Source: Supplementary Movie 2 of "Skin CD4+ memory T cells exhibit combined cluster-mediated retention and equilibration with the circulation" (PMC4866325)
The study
The authors ask where CD4+ T cells sit in mouse skin, how they exchange with the blood, and how past infection or inflammation affects this.

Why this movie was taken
It shows the cell-tracking analysis of intravital two-photon imaging in anaesthetised mice, 31 days after flank skin infection with herpes simplex virus (HSV-1). Virus-specific gDT-II CD4+ T cells carrying GFP (green) had been transferred the day before infection. Hairs are also green, by autofluorescence; collagen of the dermis is blue (second harmonic generation). Tracks are first white, then split by colour: magenta, peri-follicular (defined as staying within 50 µm of the centre of a cell cluster for more than 10 min); turquoise, the rest, labelled inter-follicular. One field of view, with a title card at the start. Z-stacks were taken every 60 s, 40–100 µm below the surface; the clock in the last frame reads 28 min. Scale bar 30 µm.

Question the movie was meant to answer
How do the T cells move near hair follicles and between them, and do the two groups differ in speed, path shape or position over time?

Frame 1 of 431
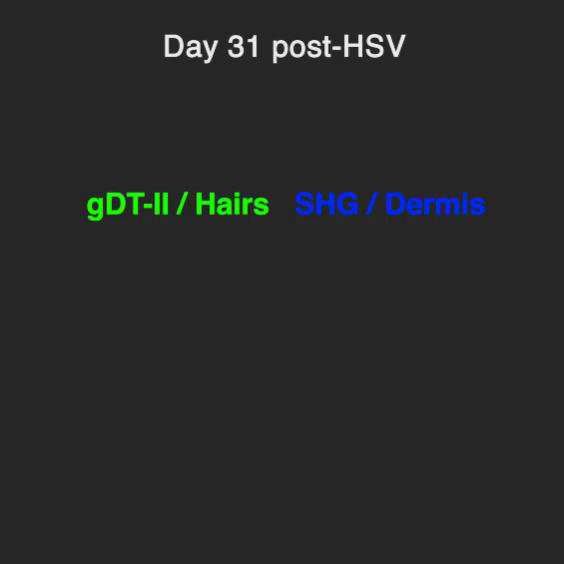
The system is mouse flank skin a month after HSV-1 infection, patrolled by virus-specific memory CD4+ T cells. The gDT-II cells carry a T-cell receptor for a peptide of HSV glycoprotein D shown on MHC class II. Transferred a day before infection, they would have been primed in draining lymph nodes, expanded and entered the skin. Their GFP reports identity and position, not activation. In this flank model infectious virus is normally cleared within about two weeks, so at day 31 these should be memory cells rather than effectors fighting replicating virus.

Around them, collagen, seen by second harmonic generation, forms the dermal scaffold through which T cells crawl amoeboid-fashion, while hair follicles interrupt it as epithelial niches. In other work, follicle keratinocytes make chemokines and survival cytokines, and MHC II-bearing antigen-presenting cells gather nearby; either could probably hold CD4+ cells in clusters. Cells between follicles may instead roam and eventually leave through lymphatics. Tracking will test whether the two groups move differently, although defining one by staying near a cluster partly builds confinement into it.

This frame is only the title card, confirming day 31 and the labels; no cells or tissue are visible yet, so T-cell position and motility remain unknown.

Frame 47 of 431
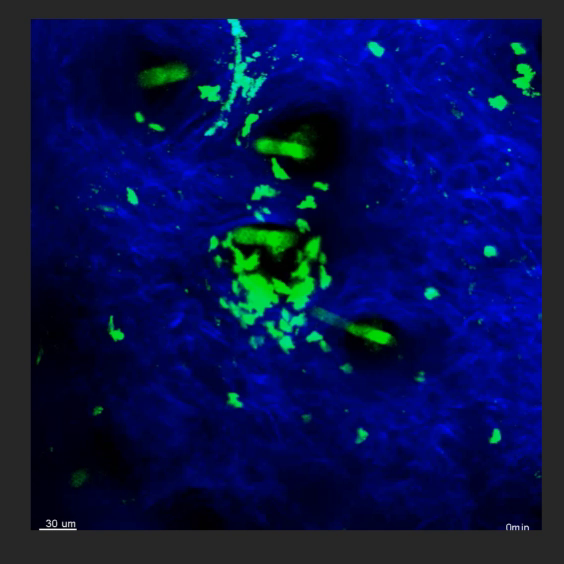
A month after infection, the gDT-II memory cells are concentrated at one follicle rather than shared evenly among them. Dozens of GFP-bearing cells pack into a cluster about 90–100 µm across, wrapping one side of a hair and the collagen-free gap beside it. The other three clear hairs have only a few cells nearby, and single cells, rounded or slightly elongated, lie scattered through the collagen between follicles.

A follicle alone is therefore not enough to hold a cluster; something local must differ, perhaps antigen-presenting cells, chemokine or lingering viral antigen. In genital HSV infection, macrophage-derived CCL5 helps maintain memory-cell clusters; a similar mechanism is possible here, but no such cells are labelled. The cluster roughly fills the 50 µm radius used to define peri-follicular cells. The branched strand near the upper hairs is not cell-shaped, so may be autofluorescent fibre or debris.

This is 0 min, so motility cannot yet be judged.

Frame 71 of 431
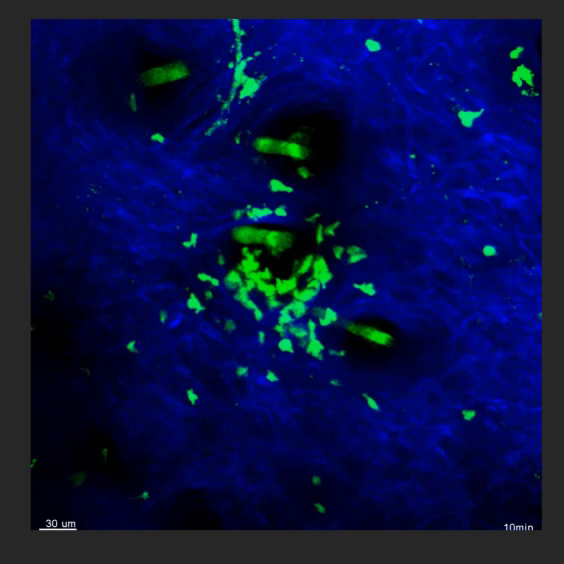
The gDT-II memory cells are actively migrating, and the cluster behaves as a dynamic neighbourhood rather than a fixed aggregate. Over 10 min its cells rearrange and change shape. The dense mass loosens and separate cells appear in the collagen around its rim, yet a core stays beside the same hair. The hairs hold position, so sideways tissue drift does not explain this. Collagen and hair signals do fade by roughly a tenth or more across the field, from a focus or light loss, but after allowing for that the area covered by cells 50–100 µm from the cluster's centre still rises by about three quarters while the core shrinks slightly. The loosening is therefore largely real.

Dermal cells differ widely. One below the cluster appears to travel about 90 µm away from it, roughly 9 µm/min. Two others, from opposite sides, approach its edge, while a rounded cell nearby barely moves. Traffic therefore runs both ways, so the cluster probably persists through local retention and return, perhaps via chemokine or brief contacts with antigen-presenting cells; neither is visible. The immobile cell could be pausing, arrested or dying.

The branched strand stays put while a cell moves onto it, supporting a non-cellular origin.

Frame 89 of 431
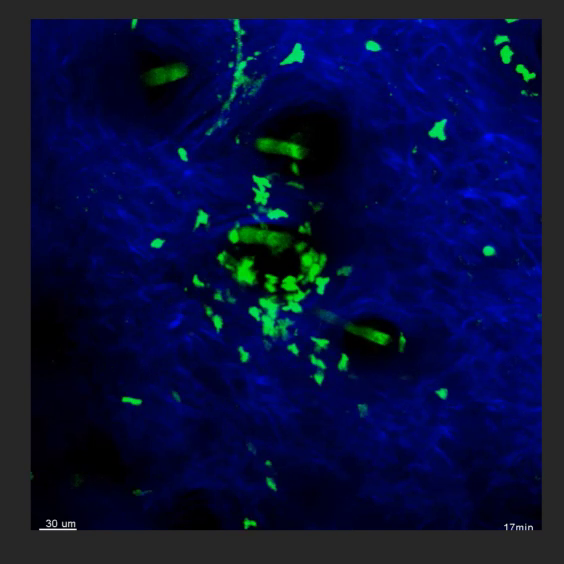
The gDT-II cells keep trafficking between the cluster and the surrounding dermis, and this interval shows that a follicle is something a cell can visit. One cell leaves the cluster's rim and crawls about 50 µm in 7 min (roughly 7 µm/min) past the smaller neighbouring hair to its far side. Another comes off the branched strand, which stays behind, strengthening the case that the strand is not a T cell.

Inside the cluster, cells keep jostling and the dense mass opens into an arc around the collagen-free gap. The spread into the collagen beyond is not sustained: the area covered by those outer cells peaks near 12 min and then falls by about a third by 17 min, even after allowing for the gradual dimming of the field. Some probably rejoin the core or move in depth. The same hair still holds the core, so retention looks local and collective, with individual cells weakly held. Two or three cells also stay close together between the two central hairs for several minutes, perhaps sharing an unseen antigen-presenting cell, or by chance.

Two rounded dermal cells stay put as neighbours move, so their arrest is cell-specific and not a tissue-wide loss of motility.

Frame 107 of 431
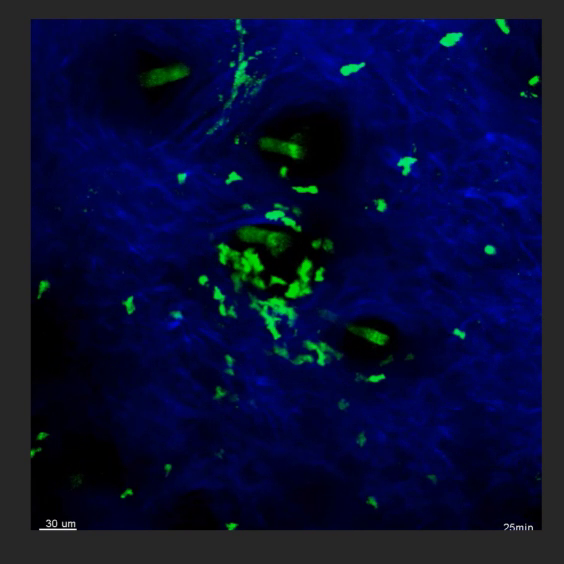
The gDT-II cells outside the cluster are crawling persistently, while the cluster keeps its place by continual reshuffling. Over these 8 min one dermal cell travels about 50 µm away past the cluster's flank, another moves about 40 µm toward the central follicles, and a third slips about 50 µm outward from the edge of the gap between the central hairs, roughly 5–7 µm/min each.

Within the cluster, cells redistribute into two masses along the follicle's margin and a looser group in the collagen beyond. This suggests movement continues but is turned back locally, perhaps by chemokine or adhesion to follicle epithelium; crowding prevents reliable speed estimates by eye.

The small group between the central hairs has largely separated, so any shared contact was brief. A rounded cell in the upper dermis, one of the two that had held still since the start, elongates and crawls away after about 20 min, showing that even a long arrest can be a pause. The other remains round and fixed, so it may be in a longer pause, durably arrested or dying.

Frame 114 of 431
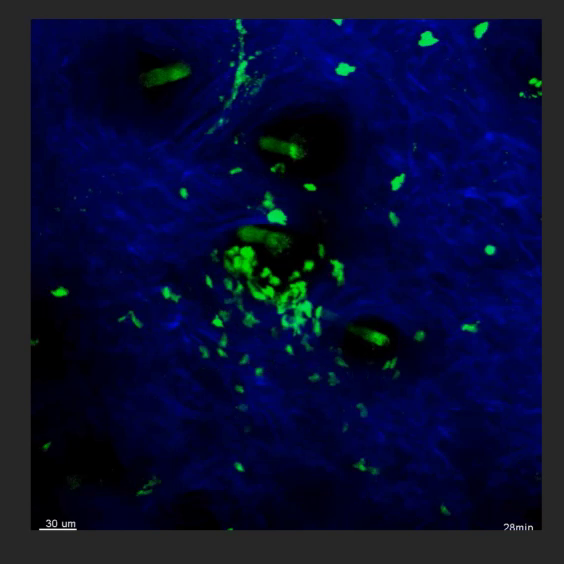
The gDT-II cluster reshuffles between the follicle and the nearby collagen without a clear net move outward. Between 25 and 28 min, the outer clump facing the smaller hair breaks into separate, mostly small cells scattered through the dermis. At the same time, cells nearer the follicle rejoin as a band along its margin, and the largest connected mass more than doubles in area. The average distance of the cells from the cluster's centre stays near 40 µm, so loosening at one edge is balanced by regathering at the other. Retention could still be weaker away from the follicle, as expected if adhesion or chemokine signals are strongest beside it, but this interval does not establish it. Collagen and hairs have dimmed steadily through the recording, which can make cells look smaller and fewer.

Dermal cells continue at about 5–6 µm/min: several cells in the upper dermis move 15–20 µm in 3 min. The fixed round cell has still not moved; durable arrest or death is likely, although its neighbour's late restart leaves a long pause possible.

The clock ends here with the cluster still at its original hair. Whether individual cells stay for 28 min or are exchanged cannot be told by eye; that is what the tracks must show.

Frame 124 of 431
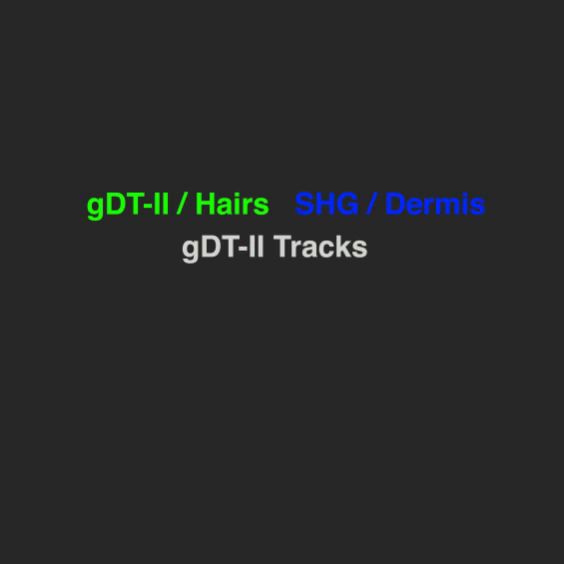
The gDT-II cells and skin are not shown here, so nothing new is learned about the system; this card introduces tracks for the labelled T cells, probably over the same 28 min. Those tracks can separate two ways the cluster could hold its place: the same cells circling within the niche, which would give short, folded paths that stay beside the follicle, or steady turnover, which would give many paths crossing its edge in both directions.

Tracking should be most reliable for the dermal cells. At the 5–9 µm/min estimated earlier, a cell moves roughly its own diameter between stacks taken 60 s apart, which is easy to follow in sparse collagen. In the packed cluster a neighbour lies about as close as the cell's next position, so identities could be swapped or tracks cut short. Cells leaving the imaged depth would also end tracks early.

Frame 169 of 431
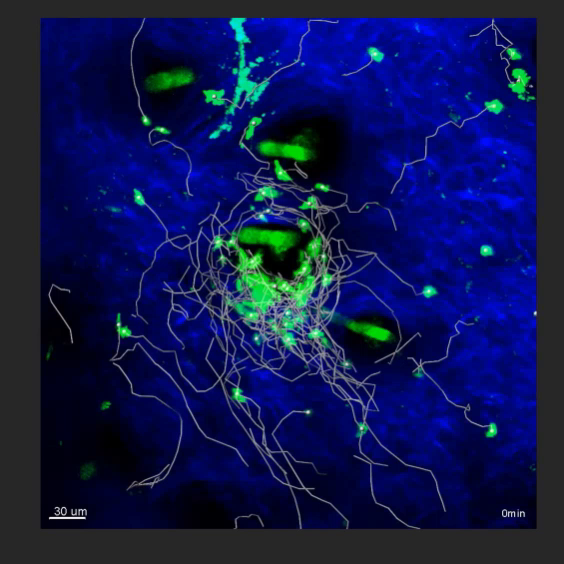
The gDT-II cells appear to hold the cluster together mainly by folding their paths around one follicle, with some exchange with the dermis. The clock is back at 0 min, so the tracks show what these cells do next. Near the cluster they form a tangled wreath that largely skirts the hair and the collagen-free gap. It is densest over the cluster, but paths also run along the sparsely occupied far side of the follicle, so the niche is wider than the one-sided cluster suggested. No other follicle has such a wreath, which supports a local cue.

Dermal cells take longer, more open paths. One ends about 110 µm from its start, roughly 4 µm/min net if followed throughout, and one from the dermis reaches the cluster's rim. Several paths run side by side below the cluster, perhaps guided by collagen or vessels, although paths without a cell now begin later and their direction is unknown.

The fixed round cell carries a track point but no visible path, as expected if it never moves. In the wreath, broken or swapped tracks could still disguise turnover.

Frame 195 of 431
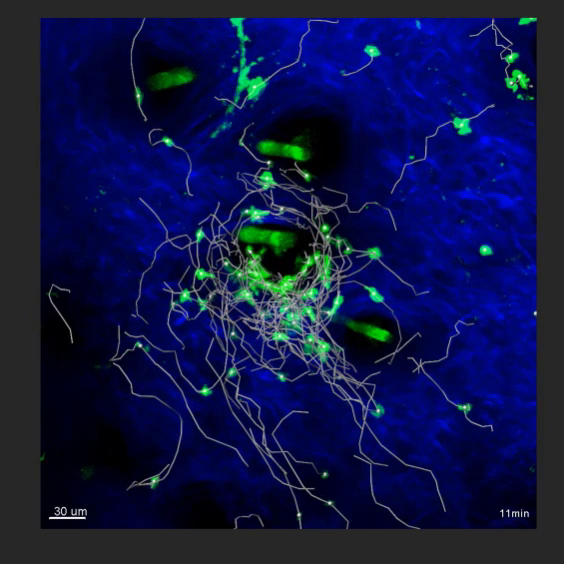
The gDT-II cells both join and leave the niche, so this replay of the same recording shows two-way exchange along individual paths. Two dermal cells reach the cluster's rim from opposite sides. One covers about 50 µm in 7 min and meets another cell at the rim at about 10 min. A minute later one tracked point lies farther in while a cell still waits at the rim, so the visitor either entered or was confused with its neighbour at the contact. Meanwhile a cell beyond the cluster travels nearly 100 µm away (about 9 µm/min), and others occupy the roughly parallel paths beside it. At least some of these routes therefore carry outbound traffic, consistent with guidance by collagen or an unseen vessel.

On the cluster's sparse far side, cells stretch along the follicle's curved margin for several minutes, so the wreath there reflects cells hugging that border. On the crowded side, the mass opens into separate cells beyond a band lining the gap.

The dermal cell with the 110 µm path pauses for about 7 min before crawling, so its 4 µm/min average mixes arrest with faster movement.

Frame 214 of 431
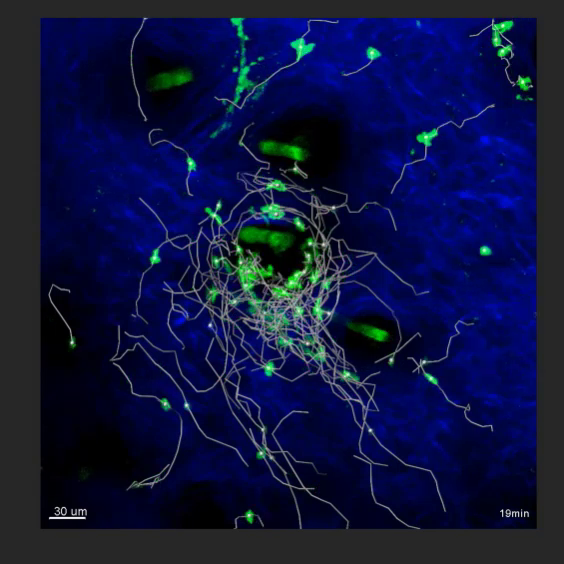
The gDT-II cells continue two-way exchange, and the fates of visitors now diverge at the niche edge. A cell waiting at the rim moves about 20 µm inward and merges with the cluster. On the opposite rim, two cells come together at about 13–15 min, then part: one stays while the other crawls about 30 µm outward in 4 min. Brief contact therefore does not dictate retention. Below the cluster, a cell that had moved well out into the dermis turns round and comes back about 35 µm between 11 and 15 min, meeting an outbound cell on the way, so leaving need not be final.

Follicles also differ in holding power. A cell curves about 55 µm around the smaller hair in 8 min without settling, whereas cells at the main follicle repeatedly regroup along its margin, including the sparse far side. This fits a local cue, perhaps chemokine or antigen-presenting cells, rather than follicle structure alone.

Dermal cells keep migrating, one about 50 µm away from the branched strand, while the fixed round cell remains arrested.

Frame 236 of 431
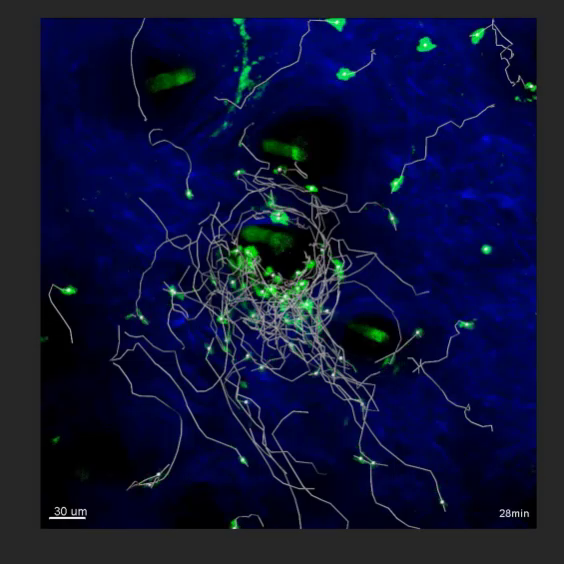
The gDT-II cells keep leaving the niche for the dermis while a core remains at the original follicle, without a clear net outflow. Below the cluster, one cell travels about 85 µm away in 9 min (roughly 9 µm/min) and another about 65 µm, so at least two of the long, near-parallel paths carry outbound cells here. Another cell leaves the far side and moves about 50 µm into the collagen, slowing midway.

The core survives by rearranging. Cells line the follicle's gap at 20–23 min, separate into clumps by about 24–25 min, and rejoin along the gap by 27–28 min, while a few persist along the far margin. After allowing for the dimming of the whole field, the area covered by cells in and just outside the cluster falls only by about a tenth. Local attraction or adhesion probably slows exit without preventing it; inflow need not match outflow over so short a period.

Two cells touching between the central hairs part to about 60 µm, so this contact too is brief. One cell without a visible path crawls about 35 µm in the upper dermis, whereas the fixed round cell's unchanged position supports its arrest.

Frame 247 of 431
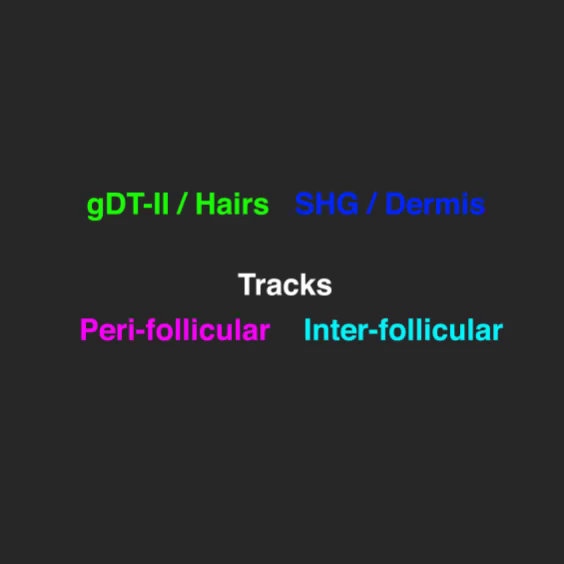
The gDT-II cells and skin are out of view, so the system shows nothing new; this card only announces that the tracks will be sorted into peri-follicular and inter-follicular groups.

The sorting can identify which cells supply the outward traffic. If the paths leading away from the cluster are classed as peri-follicular, those cells lingered for more than 10 min and then escaped, so the niche holds its residents reversibly. If they are inter-follicular, they may belong to brief visitors passing a more stable core, or to residents whose tracks were broken in the crowd. The labels describe behaviour during less than half an hour and need not mark separate T-cell subsets, since one cell could switch between them.

Speed is not part of the definition, so slower peri-follicular movement would be better evidence of local adhesion or antigen contact than confinement, which the definition partly guarantees.

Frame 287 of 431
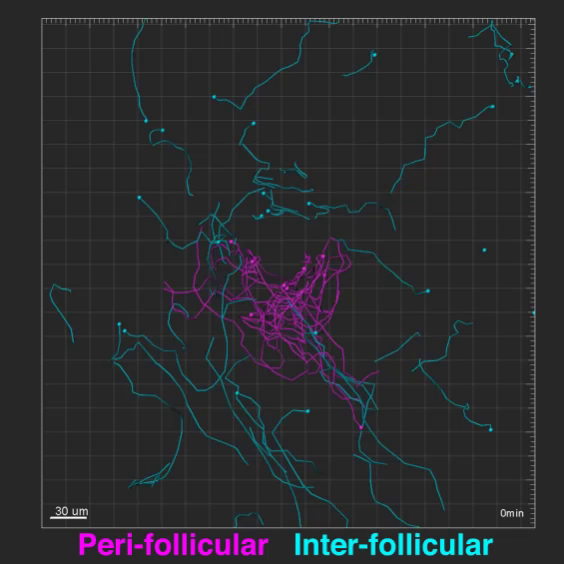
The gDT-II cells separate into a compact resident-like group and a wide-ranging group, although the boundary between them is porous. At 0 min, with cells and collagen hidden, peri-follicular paths fold over one another in a tangle about 100 µm across, while most inter-follicular paths are long and open.

One peri-follicular cell starts about 120 µm from the tangle's centre, on a path leading inward, so it was probably recruited from the dermis. An inter-follicular cell starts inside the tangle, so it probably leaves soon, unless its track broke. Both groups share the corridor below the cluster.

Some short, folded paths between the central hairs count as inter-follicular because the definition follows the cluster, not the hair. Roughly a tenth of the earlier unsorted path length is missing from both groups, mostly arcs at the niche's edge and along the follicle's far side, so cells crossing that edge are under-represented here. Only about ten peri-follicular cells are marked at 0 min against dozens seen, so turnover in the core remains undersampled.

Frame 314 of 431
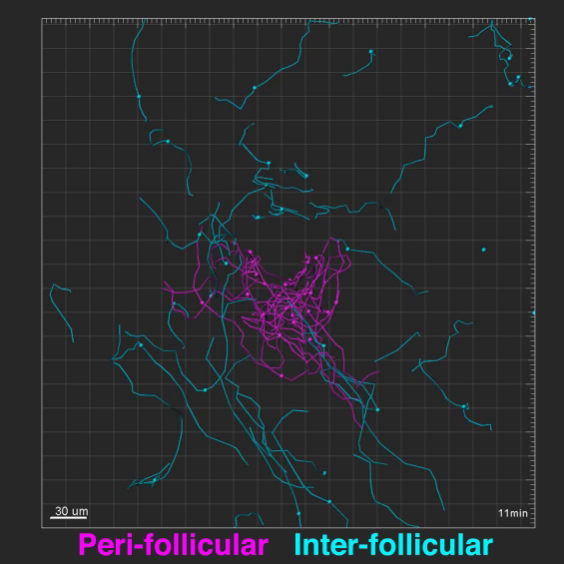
The gDT-II niche exchanges cells while keeping its core. The inter-follicular cell that began inside the tangle barely moves for 3 min, then leaves along the lower corridor, about 80 µm by 11 min, as predicted. A second inter-follicular cell heads out behind it, at roughly 8 µm/min. The peri-follicular cell that started in that corridor crawls about 45 µm inward in the first 4 min and reaches the tangle, so the corridor carries traffic both ways. Another inter-follicular cell travels about 75 µm from the dermis to the tangle's opposite edge.

Peri-follicular does not mean slow: one such cell crawls about 65 µm along the tangle's outer flank between 3 and 11 min, also near 8 µm/min. Most others turn within the core, so redirection, perhaps by chemokine or contacts, may retain cells more than arrest does.

Marked peri-follicular cells rise from about 10 to about 24, mostly within the core, which probably reflects tracks beginning in the crowd rather than recruitment. An isolated dermal cell, matching the fixed round one, still barely moves.

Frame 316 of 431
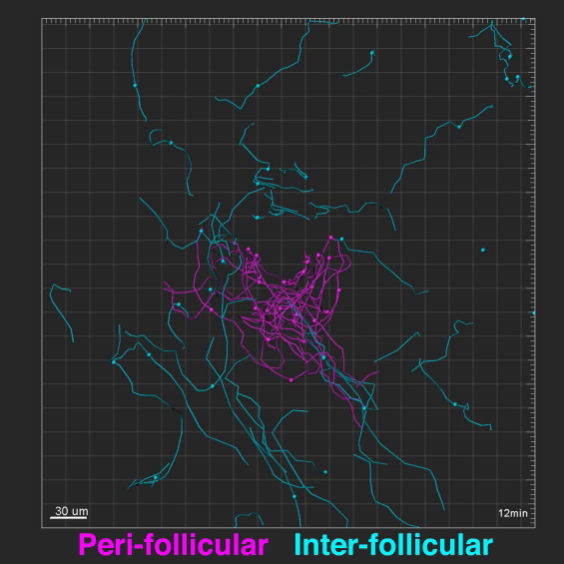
The gDT-II cells keep the same pattern over this single minute, with fast cells inside the niche as well as outside it. One peri-follicular cell on the tangle's outlying flank crawls about 10 µm inward, and another on the lower loop covers a similar distance, so the niche still seems to redirect its cells more than slow them.

Below the cluster the two leavers now differ. The second outbound cell advances about 10 µm, while the first turns, shifting sideways by about 11 µm and ending slightly nearer the cluster, so escape is not strictly straight and may be reversible.

The dermal visitor at the opposite edge moves another 10 µm or so and now lies about one cell diameter from a peri-follicular cell. They could be touching, but dots cannot show contact. The isolated dermal cell remains arrested. One step is too short to compare the groups' speeds.

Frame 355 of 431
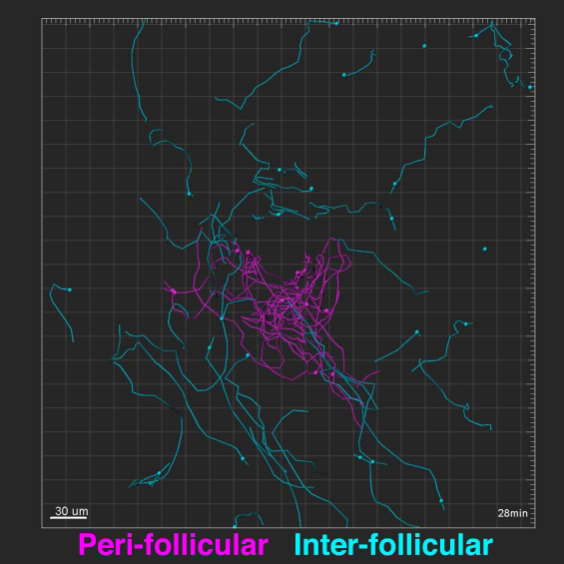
The gDT-II core proves leaky: cells classed as peri-follicular also leave it, so retention is reversible. From 15 min, some crawl down the outer flank into the corridor, one reaching about 105 µm from the tangle's centre. Between 22 and 28 min, others move out along the opposite arm, ending about 90 µm from the centre at roughly 7–8 µm/min. Others still turn within the core, so local cues probably bias movement without anchoring cells.

Exit is reversible too. The first inter-follicular leaver doubles back, about 35 µm by 15 min, and meets the second; after that contact one point heads outward and another goes back toward the tangle before turning out again. Recruitment continues: another inter-follicular cell travels about 80 µm from the dermis into the tangle's edge by 22 min, then its track ends. The visitor at the opposite rim also loses its track by 15 min. Both may have joined the core, so inter-follicular probably includes new arrivals. Meanwhile, an outbound cell ends about 200 µm away.

Marked peri-follicular cells roughly halve by 28 min, through broken tracks, fading signal, movement in depth or real exit, so net loss cannot be inferred. The isolated dermal cell has stayed put for the whole recording.

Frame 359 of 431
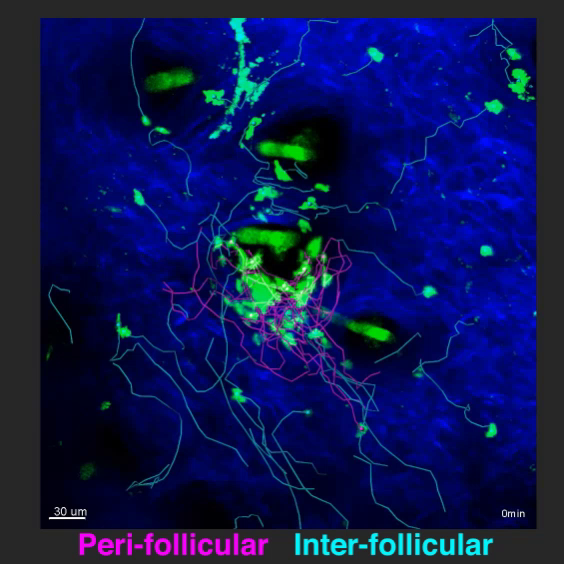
The gDT-II cells and skin are back at 0 min of the same recording, so no new behaviour has occurred, but the classified paths can now be placed in tissue. Peri-follicular paths form a crescent over the cluster and into the collagen just beyond it. The side of the hair facing the next central follicle has no peri-follicular paths: those seen there before sorting are now either called inter-follicular or left out of both groups. The niche is therefore polarised, and probably includes dermis as well as follicle epithelium, where antigen-presenting cells or chemokine could act; neither is labelled.

Several inter-follicular cells sit beside the upper central hair, and their short, folded paths lie close to it. That group therefore includes cells near follicles without a large cluster, not only cells in open dermis.

The peri-follicular recruit in the lower corridor is a real GFP-bearing cell, well outside the cluster at the start. The isolated track point coincides with the fixed round cell, which strengthens its identification.

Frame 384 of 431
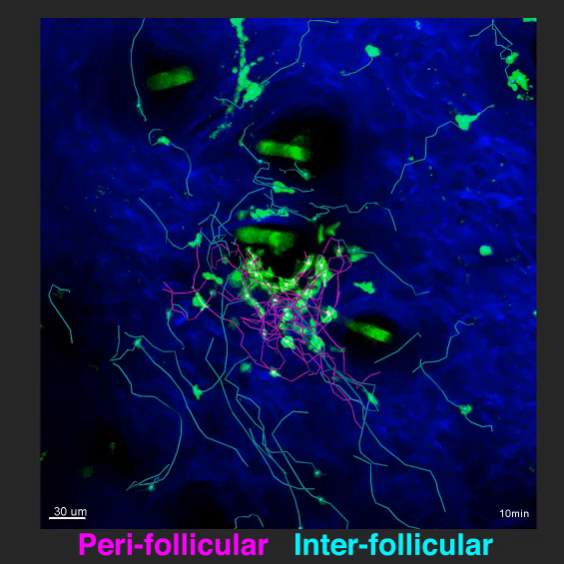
This replay of the same 10 min shows that the two classes describe position around the cluster more than attachment to the follicle. As the dense gDT-II mass opens into a band along the gap and separate cells in the collagen, peri-follicular marks lie on both groups, so the class spans cells at the follicle margin and motile dermal cells. One of these slips from beside the hair by 3 min and crawls down the cluster's outer flank through collagen. Conversely, elongated cells gather along the back of this same hair, yet are called inter-follicular because they lie beyond the cluster's radius, as suspected earlier.

Two inter-follicular dermal cells travel about 60–70 µm to opposite rims, so that class includes incoming cells. Marks increase as packed cells separate, although the area covered by cells in the core falls slightly, which supports better tracking rather than recruitment as the reason. Several GFP-bearing cells there have no mark in this sorted set. The isolated round cell stays arrested while its neighbours crawl.

